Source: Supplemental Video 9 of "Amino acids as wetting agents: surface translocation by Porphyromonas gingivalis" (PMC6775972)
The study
The authors stab this oral anaerobe under soft (0.3%) agar in an anaerobic chamber slide, film cells between agar and coverslip for days, and test which surface and secretion proteins affect their behaviour.

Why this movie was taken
It is one of the mutant recordings. The cells are strain 381 with fimC deleted; FimC is an accessory component of the major (FimA) fimbriae. Phase contrast, no fluorescent marker; grey levels only show cells against medium. Three panels side by side: left and middle share the authors' printed label "Surface translocation", right is labelled "Pseudofilaments" (the authors' word for chains of cells). The labels are not evidence of what happens. No wild type is shown. Stated interval 15 ms, played at 29 frames/s, about 40 s long; the clock at right (00:00:00:00 to 00:00:39:10) matches playback length, so it is probably not real time. It is unsure whether all panels share one speed or culture age. The middle scale bar seems to read 10 µm; the left one is illegible.

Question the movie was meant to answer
Without FimC, do the cells and cell chains move, and if so how, and do cells settle on the surface?

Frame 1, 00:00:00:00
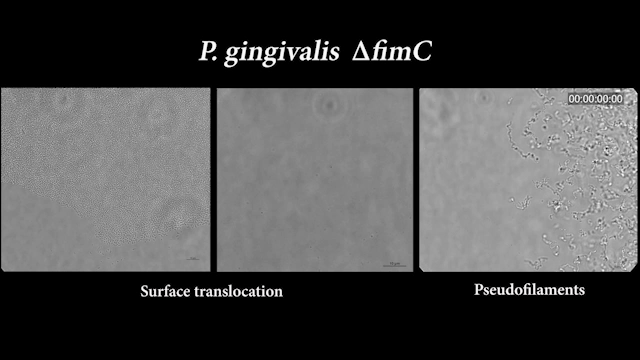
*Porphyromonas gingivalis* is a short, rod-shaped anaerobe of the gum pocket that has no flagella, so any displacement here must come from another source: a surface-based mechanism, pushing by growth, Brownian motion or liquid flow between agar and glass. Its cells carry thin FimA fimbriae, which in other work help them hold on to surfaces, partner bacteria and each other. FimC is an accessory, probably tip-located adhesive protein of these fibres; in other work, mutants lacking it stopped clumping together and their fimbriae bound a streptococcal protein, fibronectin and collagen less well (PMC3647041). This mutant tests whether cells without FimC still move and settle, but with no wild type in this movie it cannot by itself reveal what FimC contributes.

The mutant cells are in three states. In the left panel they form a dense, fairly even sheet of tiny cells with a sharp border, and one or two dozen separate cells stand in the medium just beyond it. In the middle panel only a few specks are scattered, probably single cells or small groups, some perhaps debris. In the right panel cells remain joined in bent, beaded chains and clumps, with loose ends reaching into open space. As loss of FimC weakens clumping elsewhere, these chains are more probably cells that failed to separate after division than cells stuck together. A still frame cannot show which cells are attached, drifting or self-propelled.

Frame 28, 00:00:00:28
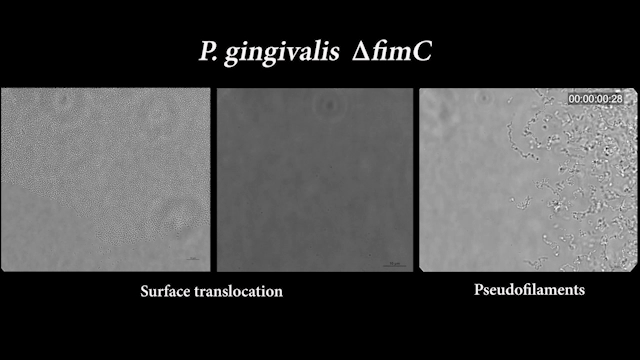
At least one cell without FimC is free to travel, while its neighbours stay put. In the middle field a single cell near the scale bar shifts by roughly 8 µm (if the bar is 10 µm), first sideways, then away from its starting row with a change of direction, and a fainter, elongated one near the field's edge also appears to wander. Several other specks hold their positions, probably cells settled on the glass or agar, so field drift does not explain the displacement.

The turning path suits a loose cell wandering by Brownian motion. The recording shows only about four distinct images here, each held for some nine frames, so the cell covers a few micrometres from one image to the next. If images were 15 ms apart, that would mean a couple of hundred micrometres per second, implausible for a cell without flagella. The true gap is therefore probably seconds or longer, in which case Brownian motion is sufficient. Steady flow alone would not readily produce the turn.

The left sheet's border does not advance and the chains hardly change, so collective spreading is not evident yet. The middle field's uniform darkening is an illumination effect, not growth.

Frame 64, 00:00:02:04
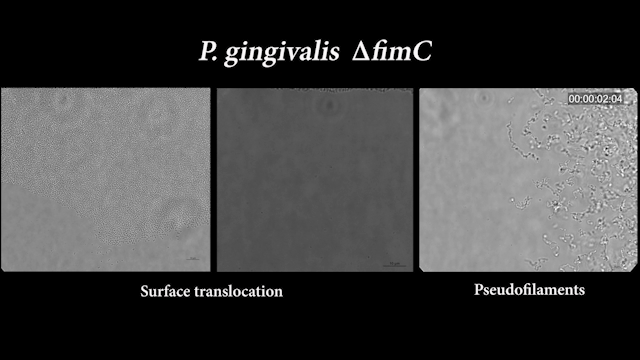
Cells without FimC now advance as a group. In the middle field, a crowded row of cells enters from the edge farthest from the scale bar, first as a few cells and then along more than half of that edge, reaching perhaps 2 µm inward. Two specks near the field's centre hold their places, so the stage did not simply slide toward a colony. They are probably settled on glass or agar, though stillness alone does not prove adhesion.

Other cells ahead of the row are loose. The one near the scale bar, the fainter one at the edge and a third nearer the centre each wander several micrometres, in different directions and with turns. This suits Brownian motion and argues against a steady current through the field.

The row stays packed as it widens, so it is probably the leading edge of a cell sheet like the one in the left panel. Crowding from growth behind it, liquid spreading between agar and glass, or active surface movement could all drive it. If the stated interval is right, division is far too slow to be the direct source; if the movie is time-lapse, growth pressure remains possible.

The left border and the chains show no clear net displacement, although the separate cells beyond that border shift slightly about their places.

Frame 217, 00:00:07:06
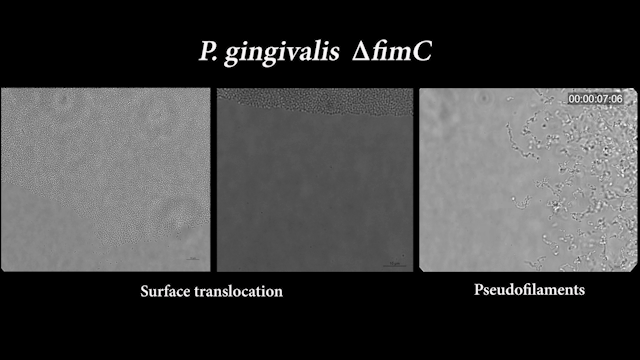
The cells without FimC keep spreading as one packed sheet. In the middle field its front advances fairly steadily, from a thin row to roughly 12 µm deep on its farthest-advanced side (if the bar is 10 µm). The front stays nearly continuous and no cells visibly break away ahead of it. This coherence argues against cells scattering singly by swimming or Brownian motion. It fits a crowd pushed from behind, carried by a spreading liquid film or moving actively while in contact. The front gains about 0.6 µm with each new image. If images are really 15 ms apart, it would move some 40 µm/s, far too fast for growth; a longer real interval, which the wandering single cells already suggest, would restore that option.

Small specks ahead behave in two ways. A few stay fixed and could be settled cells or debris. At least two others wander several micrometres with changes of direction early on and are then lost from view, so they are loose cells or particles in liquid rather than markers of a steady current.

The left sheet's border and the chains show no clear net displacement. The separate cells beyond that border keep shifting by small amounts in different directions.

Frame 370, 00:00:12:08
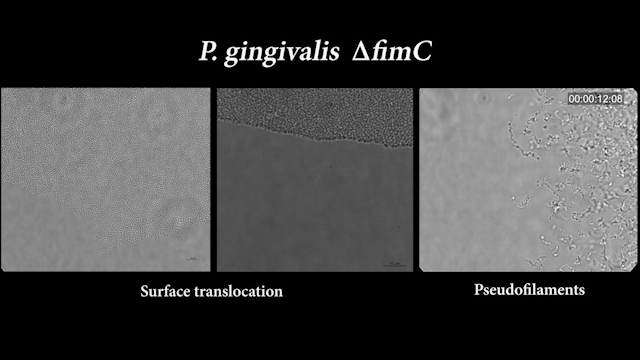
The sheet of cells without FimC slides forward as a body, not just gaining cells at its rim. In the middle field the front moves a further 10 to 14 µm (if the bar is 10 µm), most on its already leading side. A loosely textured patch several micrometres behind the edge advances with it, and late in this stretch the cell pattern behind the edge can be followed outward from one image to the next at about the front's pace. This favours cells moving together, whether by pressure from behind, liquid spreading or active movement, over rim cells crawling out alone. No cells visibly leave the edge.

Advance is fairly steady apart from one step of about 2 µm near 00:00:08:12. It coincides with a sudden change in contrast, so it is probably a refocus or recording break, not a burst of motility; the darker rim that follows need not be a new cell type or second layer.

Most specks ahead stay fixed, but one near the field's edge creeps about 3 to 4 µm sideways, so not everything ahead is attached. The left border does not advance. The chains stay in place, though the loose end of the longest one bends slightly and the chain straightens a little.

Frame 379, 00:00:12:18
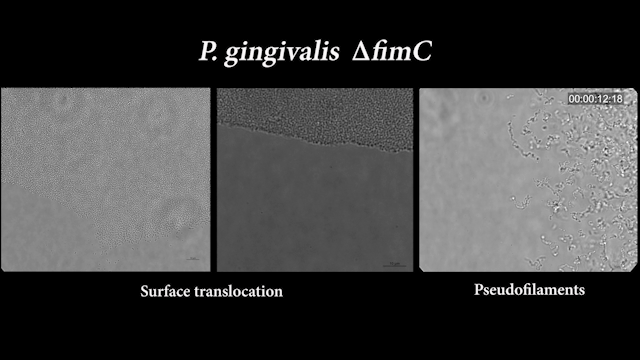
The sheet of cells without FimC advances by about 1.5 µm in the middle field (if the bar is 10 µm), at its established pace. The gain comes in two small steps of about 0.6 to 0.8 µm, which is simply how this recording plays: each image is held for some nine frames and then replaced. The cells therefore show no surge and no pause here. The whole visible edge takes part and keeps its broad bulge and dip, so the cells still move as a body rather than as individuals breaking ranks.

The specks well ahead hardly move, which argues against a stage shift. Neighbouring parts of the front gain similar amounts, as expected if the drive, whether crowd pressure, a spreading liquid film or active movement in contact, acts along its whole length.

The left border and the chains show no clear displacement.

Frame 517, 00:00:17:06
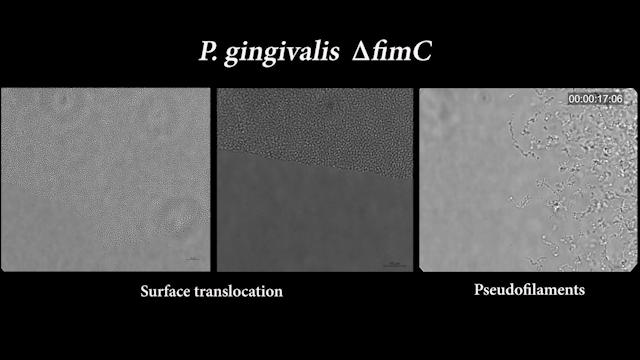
The sheet of cells without FimC keeps advancing and its edge straightens. In the middle field the whole front gains roughly 9 to 11 µm (if the bar is 10 µm) at a fairly even pace. The bulge and dip level out, leaving a slanted, only slightly ragged edge, so lagging cells catch up with their neighbours. The sheet stays packed, so more cells must be arriving from behind; the cell pattern inside it also shifts outward with the edge.

A smoothing front suits cells pushed as a crowd, or held within a spreading liquid film whose surface tension evens out bumps. In other bacteria, pilus-driven twitching often sends out finger-like rafts; none appear here, which weakens but does not exclude such movement.

The dark rim fades and cell texture changes together, supporting a focus effect over a distinct edge population. A smudge within the sheet stays fixed, so it cannot track the cells' flow.

The left border and the chains show no clear net displacement, while cells in and just beyond the left sheet keep shifting slightly.

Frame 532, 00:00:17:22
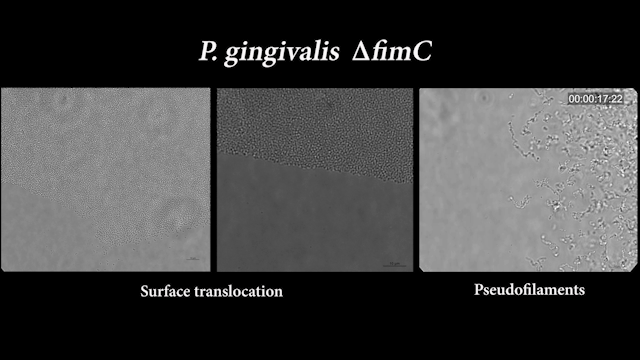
The cells without FimC continue outward as a packed sheet. In the middle field the front gains only about 1 to 2 µm (if the bar is 10 µm), roughly one or two cell lengths, at about its earlier pace, while specks ahead stay fixed. Neighbouring stretches of the front advance slightly out of step and its small bumps change, so the edge is probably loosely held and its cells can shift past one another, although differences this small are near the limit of what can be measured.

No gaps open behind the front, so supply of cells from behind keeps up with the advance. This fits crowd pressure or a spreading liquid film, but contact-dependent active movement remains possible. Whatever drives it, FimC is not essential for the sheet to advance in this chamber; whether its loss changes the speed cannot be judged without wild type.

The left border and the chains show no clear displacement.

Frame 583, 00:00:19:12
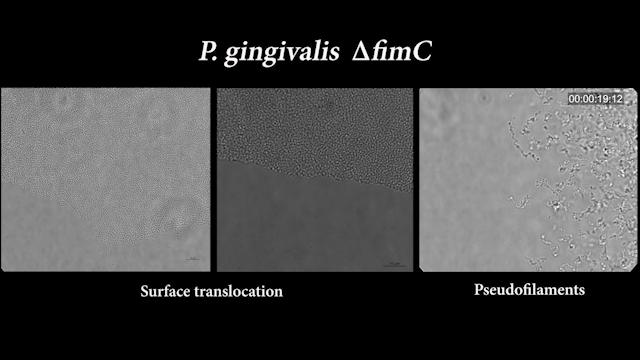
The packed sheet of cells without FimC keeps moving outward at about its earlier pace. In the middle field its whole front gains roughly 4 µm (if the bar is 10 µm), in small, even steps with no jump. The central stretch moves slightly further than its flanks, so shallow bumps reappear on the straightened edge. They stay about a cell length or so high, so neighbouring cells advance slightly out of step, but no raft breaks out. Crowd pressure or a spreading liquid film still fits, without excluding active movement in contact.

Cells in the left sheet jostle in place while its border stays put. Their pattern changes more than the empty medium beside it, most of all near the border, and the separate cells beyond shift a cell length or two without a common direction. In the same study's recording of antibiotic-treated cells such a sheet keeps its pattern almost unchanged, so this restlessness probably belongs to live cells. The left recording starts over near 00:00:19:02, so its later images only repeat what was already shown.

The chains keep their bends, including their loose ends. In the same study's wild-type recording, chains rearrange from one image to the next; here they are nearly rigid. They are probably held by agar, glass or neighbours, or cannot wriggle without FimC.

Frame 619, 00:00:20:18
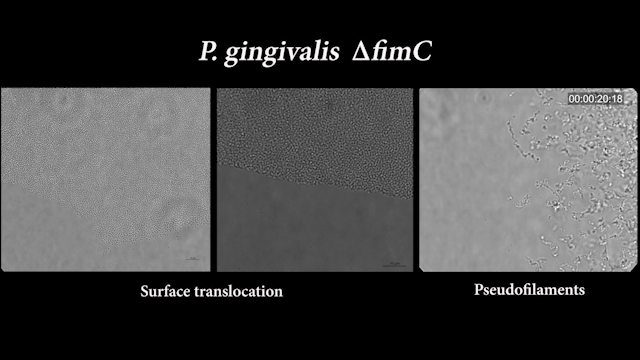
The front cells without FimC even out again as the packed sheet moves on. In the middle field the whole edge gains roughly 3 to 4 µm (if the bar is 10 µm) in small, regular steps, at its earlier pace or slightly faster. A bump about a cell length high persists at nearly the same place along the edge, then disappears as the cells beside it catch up. The bumps I described are therefore short-lived: a cell or two gets slightly ahead but does not recruit followers into a raft. Probably pressure from neighbouring cells or the surface tension of a liquid film restores the line; active cells that move only while in contact could also do so.

The bump does not slide sideways, so the edge shows no obvious sideways flow. No cells detach, and the specks ahead stay fixed.

The left border does not advance and the chains keep their places, so net spreading is evident only in the middle field; the left panel's cells jostle without carrying their border forward.

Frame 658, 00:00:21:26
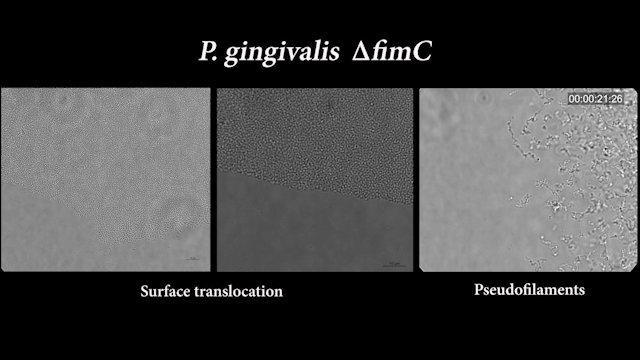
The packed sheet of cells without FimC advances by another 2 to 3 µm or so in the middle field (if the bar is 10 µm), with no surge or stall. This is about its earlier pace, perhaps slightly slower than just before. Packing behind the edge does not visibly thin, so the sheet is being refilled with cells rather than stretched over more ground.

The near-constant pace offers a weak clue to the drive. Growth throughout a small colony should speed its edge up over time, whereas growth limited to a zone near the edge, a spreading liquid film or contact-dependent active movement could keep it steady. The visible strip may be too small a part of the colony to tell these apart.

Edge bumps stay about a cell high, and no cells break away. The left border and the chains, including their loose ends, show no clear displacement.

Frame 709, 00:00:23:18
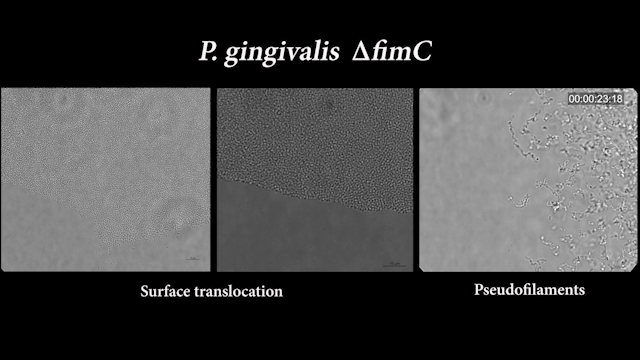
The packed sheet of cells without FimC keeps advancing in the middle field, its front gaining about 4 µm (if the bar is 10 µm) along its visible length, with no surge or stall. This is close to the earlier pace, so whatever drives the cells still acts evenly along the front. The shallow bumps that come and go remain about a cell high, and no cell breaks away.

Behind the front, the cell pattern moves outward with the edge, nearly straight, and can be matched from one image to the next, though only in part. A rigidly sliding layer should keep its pattern far better, so the cells are probably also changing neighbours as the crowd advances, like a dense fluid carried forward. Focus drift or compression could add to the loss of pattern, but could not produce the shared outward shift.

Specks ahead stay fixed, and the left border and chains show no clear displacement.

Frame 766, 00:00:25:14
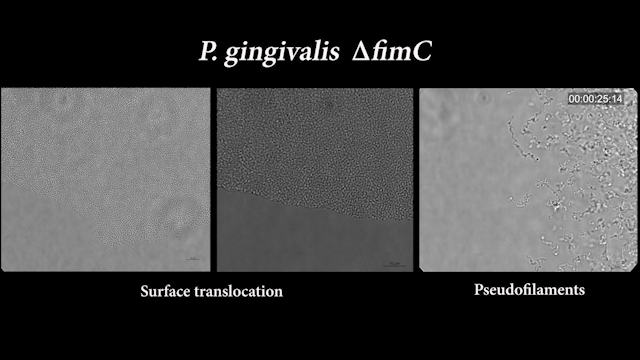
The packed sheet of cells without FimC keeps advancing as one crowd. In the middle field its whole front gains roughly 4 µm (if the bar is 10 µm), in small steps close to the recent pace, with no surge or stall. A shallow step along the front softens partway through and then reappears, so neighbouring cells briefly fall out of line and regroup, but none form a raft or break away.

The visible sheet is now some 45 to 58 µm deep, about five times deeper than early in the movie, yet its front has not sped up. If growth throughout this strip were the main drive, a deeper sheet should push its edge faster. Cells deep inside the strip move outward at nearly the front's speed, only some 10 to 15% slower at the back of the field. A drive confined to the edge would leave those inner cells behind, so it too fits poorly. Pressure from a much larger colony out of view, a spreading liquid film, or movement shared by the whole crowd fits better; growth within view could supply only the small remainder.

The left border and the chains show no clear displacement.

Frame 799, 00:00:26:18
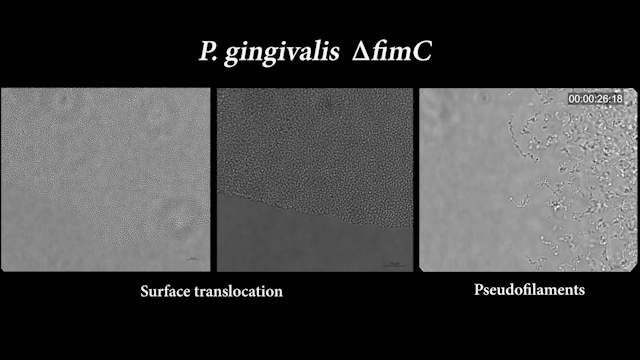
The packed sheet of cells without FimC keeps advancing as one crowd. In the middle field the front gains roughly 2.5 to 3 µm (if the bar is 10 µm), near its recent pace and by similar amounts at both ends, so the slanted edge is carried forward almost parallel to itself.

A broad, shallow shoulder, perhaps 10 µm long, travels outward with the front at nearly the same place along it, while cell-sized bumps beside it keep changing. Small irregularities thus seem to vanish faster than broad ones, as expected if neighbouring cells or the surface tension of a liquid film smooth the edge over short distances. Active cells that keep close contact could do the same. The shoulder does not drift along the edge, so the cells probably move mainly straight outward.

No cells break away. The left border and the chains, including their loose ends, show no clear displacement.

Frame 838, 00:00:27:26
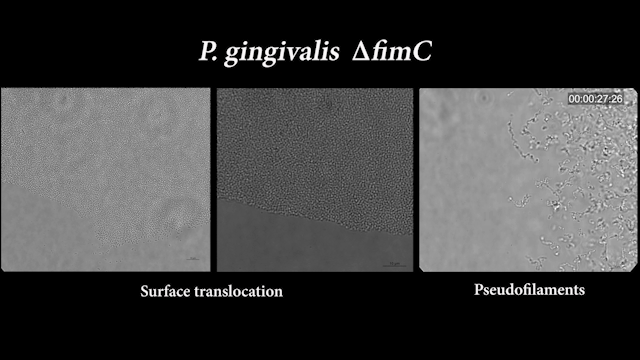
The packed sheet of cells without FimC moves outward at its recent pace and keeps its shape. In the middle field both ends of the front gain roughly 3 µm (if the bar is 10 µm), and the broad shoulder travels with it, still near the same place along the edge. Cell-sized bumps change, but no raft or single cell breaks away.

This advance claims about 200 µm² of new ground, probably a few hundred cells' worth, while packing behind it does not visibly thin. Growth within the visible strip alone would have to enlarge it by about 5%. With the doubling time of several hours known for this species, that takes tens of minutes, less if a larger hidden colony also pushes. Growth can therefore drive the front only if the real interval is far longer than stated; otherwise cells are being carried by liquid or moving actively.

The left border and the chains show no clear displacement.

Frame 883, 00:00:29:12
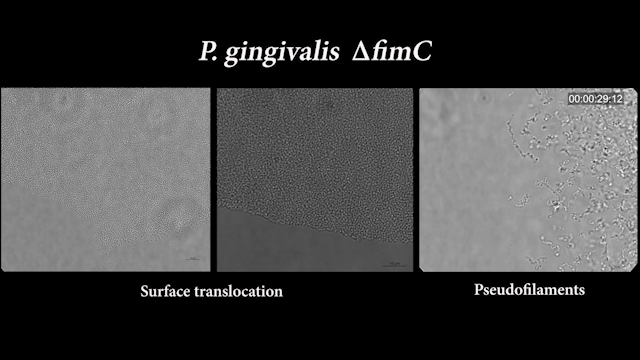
The packed sheet of cells without FimC keeps moving outward and supplies the only cells reaching new ground. In the middle field the front gains about 3 µm (if the bar is 10 µm) in small, even steps at its recent pace, with the broad shoulder roughly in place. The medium just ahead stays free of newly arrived cells, so none visibly detach, drift ahead and settle there to start separate clusters.

Settlement beneath the sheet is harder to judge. The cell pattern keeps changing while no cell-sized feature clearly stays fixed as the crowd passes, which hints that most cells remain mobile. Tight packing could hide an attached minority.

No long chains stand out within the advancing sheet, so chaining probably is not needed for this spread. The linked cells in the right panel, and the left border, show no clear displacement.

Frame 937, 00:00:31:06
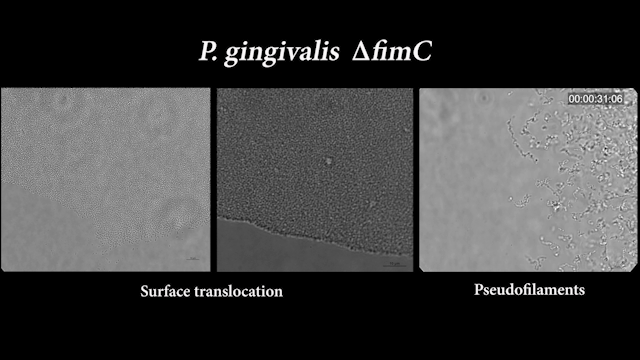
The cells without FimC carry on outward as one packed sheet, with the whole front in the middle field gaining about 5 to 6 µm (if the bar is 10 µm). The first 3 to 4 µm come at the recent pace. Roughly 2 to 2.5 µm more appear in a final step, together with an abrupt change in contrast. As near 00:00:08:12, this is probably a refocus or recording break, so the step is poor evidence for a surge of movement, and the newly dark, haloed rim need not be a distinct edge population. The front stays continuous and no cells break away.

A few compact bright spots now stand out within the sheet. They could be cell clumps, debris or small gaps revealed by the new focal plane; their sudden appearance argues against new growth. If they stay fixed as the crowd passes, they may mark attached material my last note could not have detected; if they travel, they can trace its flow.

The left border and the chains show no clear displacement.

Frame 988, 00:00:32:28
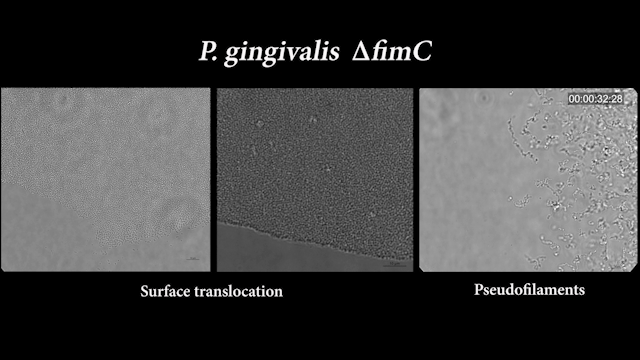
Bright marks inside the sheet travel outward with its edge, independent support that cells without FimC are carried forward from deep inside the crowd. In the middle field, two bright spots persist, one near the centre and one nearer the front. They travel roughly 3.5 and 5 µm almost straight outward (if the bar is 10 µm), while the front gains only about 2 µm. The spots need not be overtaking the edge: the front's halo, broadened by the contrast change, is narrowing again and so hides part of its advance. The spots are not fixed to the glass, and the cell pattern around them shifts outward too.

Growth spread evenly through the visible strip should make inner cells lag behind the edge, and rim-only growth should leave them still. Neither fits well. A push from a hidden colony, a spreading liquid film or collective active movement fits better.

The central spot bends and fades, and new spots appear farther back, so they may be shifting gaps or loose clumps. The left border and the chains show no clear displacement.

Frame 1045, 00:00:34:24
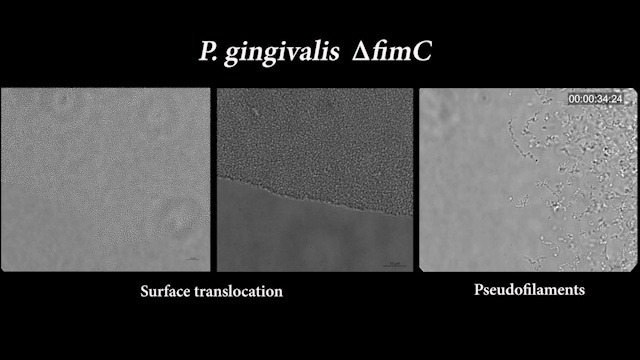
The packed sheet of cells without FimC has almost certainly not retreated, although its front in the middle field abruptly sits about 23 µm farther back (if the bar is 10 µm). The edge keeps its slope and broad shape, the cell pattern and a bright mark inside the sheet shift back by the same distance with almost no sideways change, and no cells are left stranded on the ground ahead. Withdrawing cells should distort the edge or leave stragglers, so the observer probably moved the stage to keep the front in view. The brief washout is overexposure, not cell lysis, since packed cells reappear afterwards.

On either side of the jump the cells continue outward, roughly 2 µm before and 2 µm after, at about the usual pace. The surviving bright mark, well behind the edge, moves outward over both stretches. The other spots leave the field with the repositioning or can no longer be matched, so some may have been transient gaps or loose clumps.

The left border and the chains show no clear displacement.

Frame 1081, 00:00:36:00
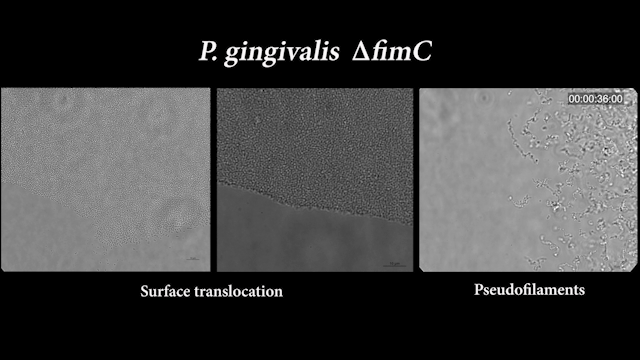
The packed sheet of cells without FimC continues its outward advance at about the pace it had before the field was repositioned. In the middle field the front gains roughly 3 µm (if the bar is 10 µm) in small, regular steps without a stall, and no cells break away.

Cells well behind the edge share this motion: the elongated bright mark that survived the repositioning, some 30 µm back, travels about 4 µm outward and shifts slightly sideways, keeping pace with the front or slightly exceeding it. Its continued travel supports movement of the whole visible strip, as expected from pressure by a larger hidden colony, a spreading liquid film or collective active movement. Residual stage drift could add to both, but faint specks ahead appear fixed and the edge changes shape, its shoulder becoming more angular, so drift alone is unlikely.

The left border and the chains show no clear displacement.

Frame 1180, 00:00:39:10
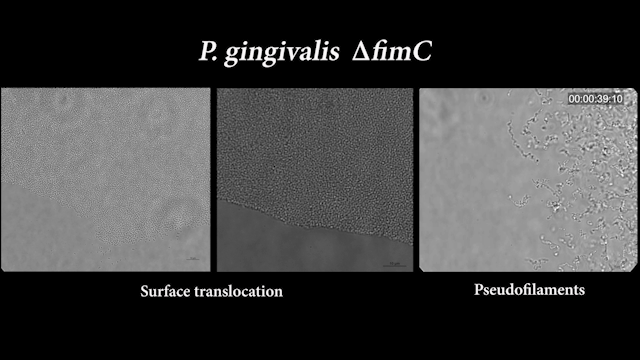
The packed sheet of cells without FimC is still advancing when the recording ends, with no sign of its drive running down. In the middle field the front gains roughly 8 µm (if the bar is 10 µm), in even steps near its long-standing pace, and cells across the visible depth move outward at nearly the same speed as the edge. Its slope and angular shoulder travel with it, and no raft or single cell breaks ahead. The dark rim fades as cell texture changes, again probably focus. The elongated mark I used as a tracer fades from view, so it was probably a transient gap or loose clump.

Cells lacking FimC can therefore spread collectively, by pressure from a larger colony, a liquid film or active movement in contact; the uncertain real interval prevents a choice. Stable settlement is not demonstrated. The left panel, whose recording starts over again near 00:00:38:04, shows cells jostling and single cells wandering slightly behind and beyond a border that does not advance. The chains persist and have only flexed and straightened slightly, by about a cell length at their loose ends, far less than wild-type chains do in the same study's recording.

